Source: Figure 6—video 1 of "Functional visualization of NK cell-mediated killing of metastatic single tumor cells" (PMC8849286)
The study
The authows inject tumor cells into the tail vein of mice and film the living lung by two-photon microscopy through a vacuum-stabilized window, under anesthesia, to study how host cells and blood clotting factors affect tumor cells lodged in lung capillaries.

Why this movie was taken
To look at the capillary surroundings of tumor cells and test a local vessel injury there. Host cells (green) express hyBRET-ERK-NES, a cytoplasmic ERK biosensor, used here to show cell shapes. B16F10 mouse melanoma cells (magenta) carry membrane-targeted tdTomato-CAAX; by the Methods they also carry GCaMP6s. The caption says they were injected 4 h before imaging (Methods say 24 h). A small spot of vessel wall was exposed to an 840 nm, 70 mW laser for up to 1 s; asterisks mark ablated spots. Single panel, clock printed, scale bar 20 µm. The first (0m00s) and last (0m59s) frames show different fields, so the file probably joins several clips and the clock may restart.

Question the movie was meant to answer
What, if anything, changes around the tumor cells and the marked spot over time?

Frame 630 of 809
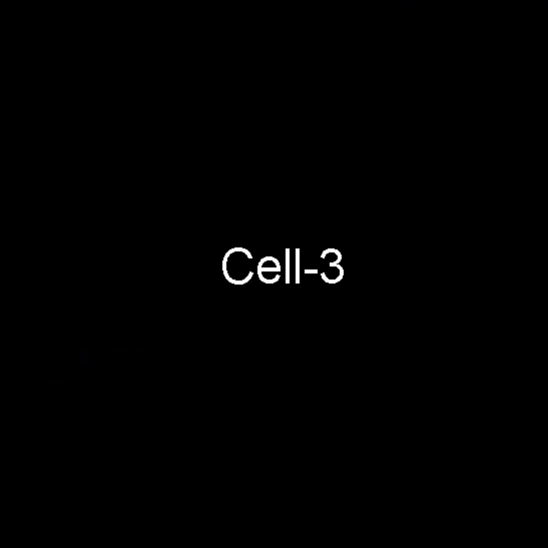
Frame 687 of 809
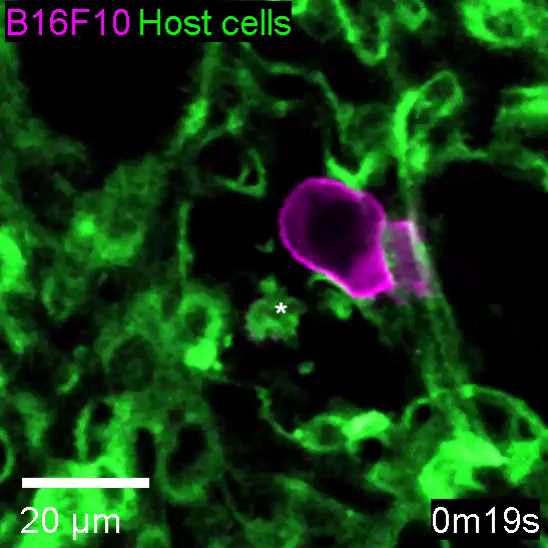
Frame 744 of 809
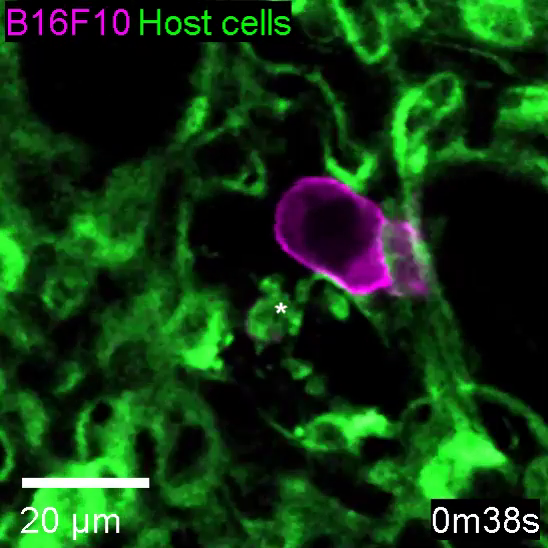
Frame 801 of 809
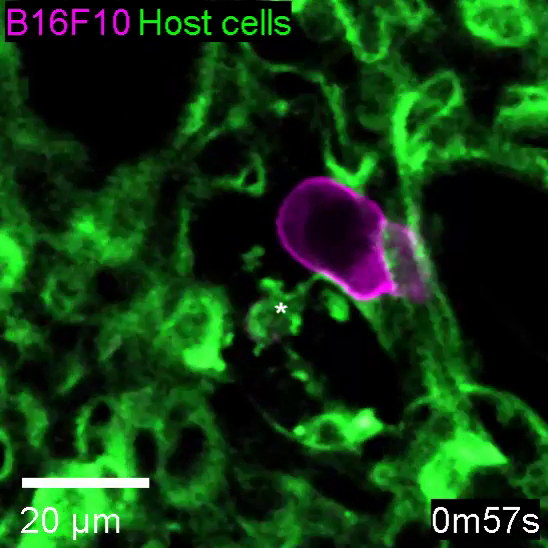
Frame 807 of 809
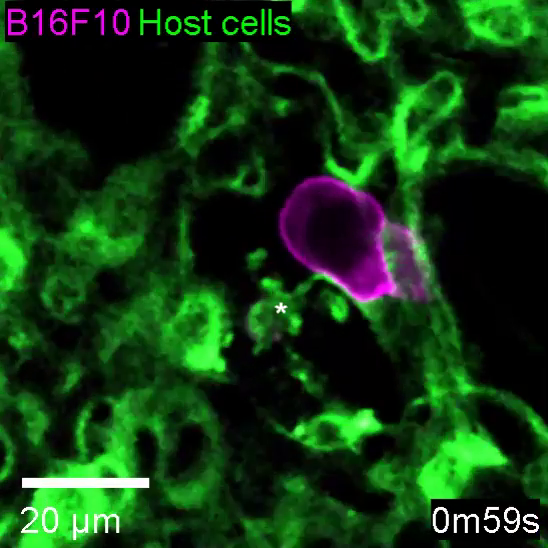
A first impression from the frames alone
Tumor membrane signal continues into the septum, beyond a thin host layer. Seen: a block several µm wide carrying both tdTomato-CAAX and host signal lies against the cell's tapered end, with a thin host line between it and the bright cell body, and a faint tumor-channel line runs along the septum. It is steady all minute, so the laser did not make it. Inference: the cell may already extend a process through or under the endothelium (early extravasation), or a host cell may have acquired tumor membrane. Either would matter for where clotting and immune cells can reach the tumor.

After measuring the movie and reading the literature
Tumor cell part overlaps a lung wall
In one of three filmed spots, a melanoma cell in a mouse lung vessel has a membrane-outlined part of about 6 by 11 micrometres lying over or within a lung wall, behind a thin strip of host cell, but one optical plane cannot say whether the cell is entering the wall, bending around tissue, or touching a second tumor cell.

First, what cannot be tested. Whether this tumor cell is inside or outside the vessel wall needs depth and an endothelial label; whether block and body are continuous needs bleaching and recovery. The movie has neither, so the cause stays open. Everything below concerns one cell, in 1 of 3 clips.

Seen. A rounded melanoma cell meets a septum with its tapered side. Against it lies a block of about 5-6 by 11 µm with both tumor membrane label and host label. Its tumor signal is four to eight times what host bleed would give, and the tumor body puts almost nothing into the green channel. A host strip lies about 1 µm outside the body rim. The block has its own brighter rim, which meets the body rim at both corners. It is there from the first image, before the thrombus. When the rims are followed, block and body fade alike, 15-25% against 11-31%, so 'steady' is fair; a small tumor-colored loop below the block is lost by about 30 s. The supposed tumor line along the septum is ordinary bleed beyond about 3 µm.

Inferred. The likeliest reading, about 45%, is a lobe of the same cell overlapping septal tissue in depth. Host signal passes through the block without being displaced, block edges are blurrier, and branched or lobed tumor cells are common in this paper's lungs. A touching second tumor cell (27%) and a process under the endothelium (20%) also fit. Against a single cell, the block does not move with the body; its brightness does not follow the cytosol either, but that test failed its own control. Joined rims could be two membranes merged by limited resolution. The host signal also rises outside the block, so that rise is not evidence for overlap, and the tumor fading may be bleaching. Transfer to a host cell is unlikely but untested.

The source paper uses these clips only for thrombus formation; its one figure of the experiment shows Cell-1. I found no description of this block. The nearest paper opened shows B16/F10 intercalating between brain endothelial cells in culture; lung imaging with labelled vessels shows only 16% of injected breast cancer cells leaving by 64 h. What is left as new is one ambiguous image. No other opened movie has both labels. Real in the pixels, single, undecidable, low interest.

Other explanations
Second tumor cell touching the first, about 27%. For: own brighter rim and a host strip between; touching or overlapping profiles exist; block does not move with the body. Against: no second membrane ridge beside the strip, only pixel-scale ripple, but that is weak at this resolution.
Process inside or under the endothelium (early extravasation), about 20%. For: the block lies between a host strip on the lumen side and a bright host line on the far side; B16/F10 intercalates between brain endothelial cells within 8 h in culture. Against: nothing marks endothelium; host signal is not displaced by the block; a septal capillary would look the same.
Host cell carrying acquired tumor membrane, about 5%. For: dual label. Against: a 72 µm² area with a continuous rim rather than puncta. Not tested by bleaching.
Bleed-through or display artefact of the block, about 3%. Against: checks. Bleed does explain the long septal line.
Laser effect: the block is in the first image; whether the laser fired just before the clip is unknown.

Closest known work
Nearest opened: PMC6433661, electron microscopy of melanoma, including B16/F10, intercalating between brain endothelial cells within 8 h, with endothelial protrusions. Same: cell line and tumor-host interleaving. Differs: brain endothelium, culture, ultrastructural proof. Left as new: only one live-lung image that may or may not show such interleaving.
PMC8811052 (opened): intravital lung with labelled vessels; arriving breast cancer cells fill capillaries by physical restraint, 16% of injected cells extravasated by 64 h. Same: live lung, single arrested cells. Differs: breast cancer; vessel label that decides inside or outside.
PMC11615401 (opened): B16-F10 in PECAM1-stained lung capillaries 6 h after injection. Same: model and timing. Differs: fixed tissue and transcriptomics.
PMC8222393 (title and opening only): endothelial remodeling favoring extravasation. PMC4324967 and PMC11799389 (titles and openings only): membrane transfer between tumor and immune cells.

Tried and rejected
Bleed-through as the block: rejected. Bleed-through as the long septal line: accepted beyond about 3 µm. My first reading that the block's rim fades more than the cell: withdrawn after following the rims. My first reading that host signal is reduced inside the block: withdrawn; it spans or exceeds the flanking levels. Host G rise as proof of overlap: withdrawn, septum outside the block rises too. Motion coupling: no clear answer. Intensity coupling: positive control failed. Cell-2 as proof that drift creates dual label: looked so by eye, not supported by numbers (mid-lobe G 6 to 12, no trend at tip; dual area falls 1771 to 1570 px). Second membrane ridge: only ripple.

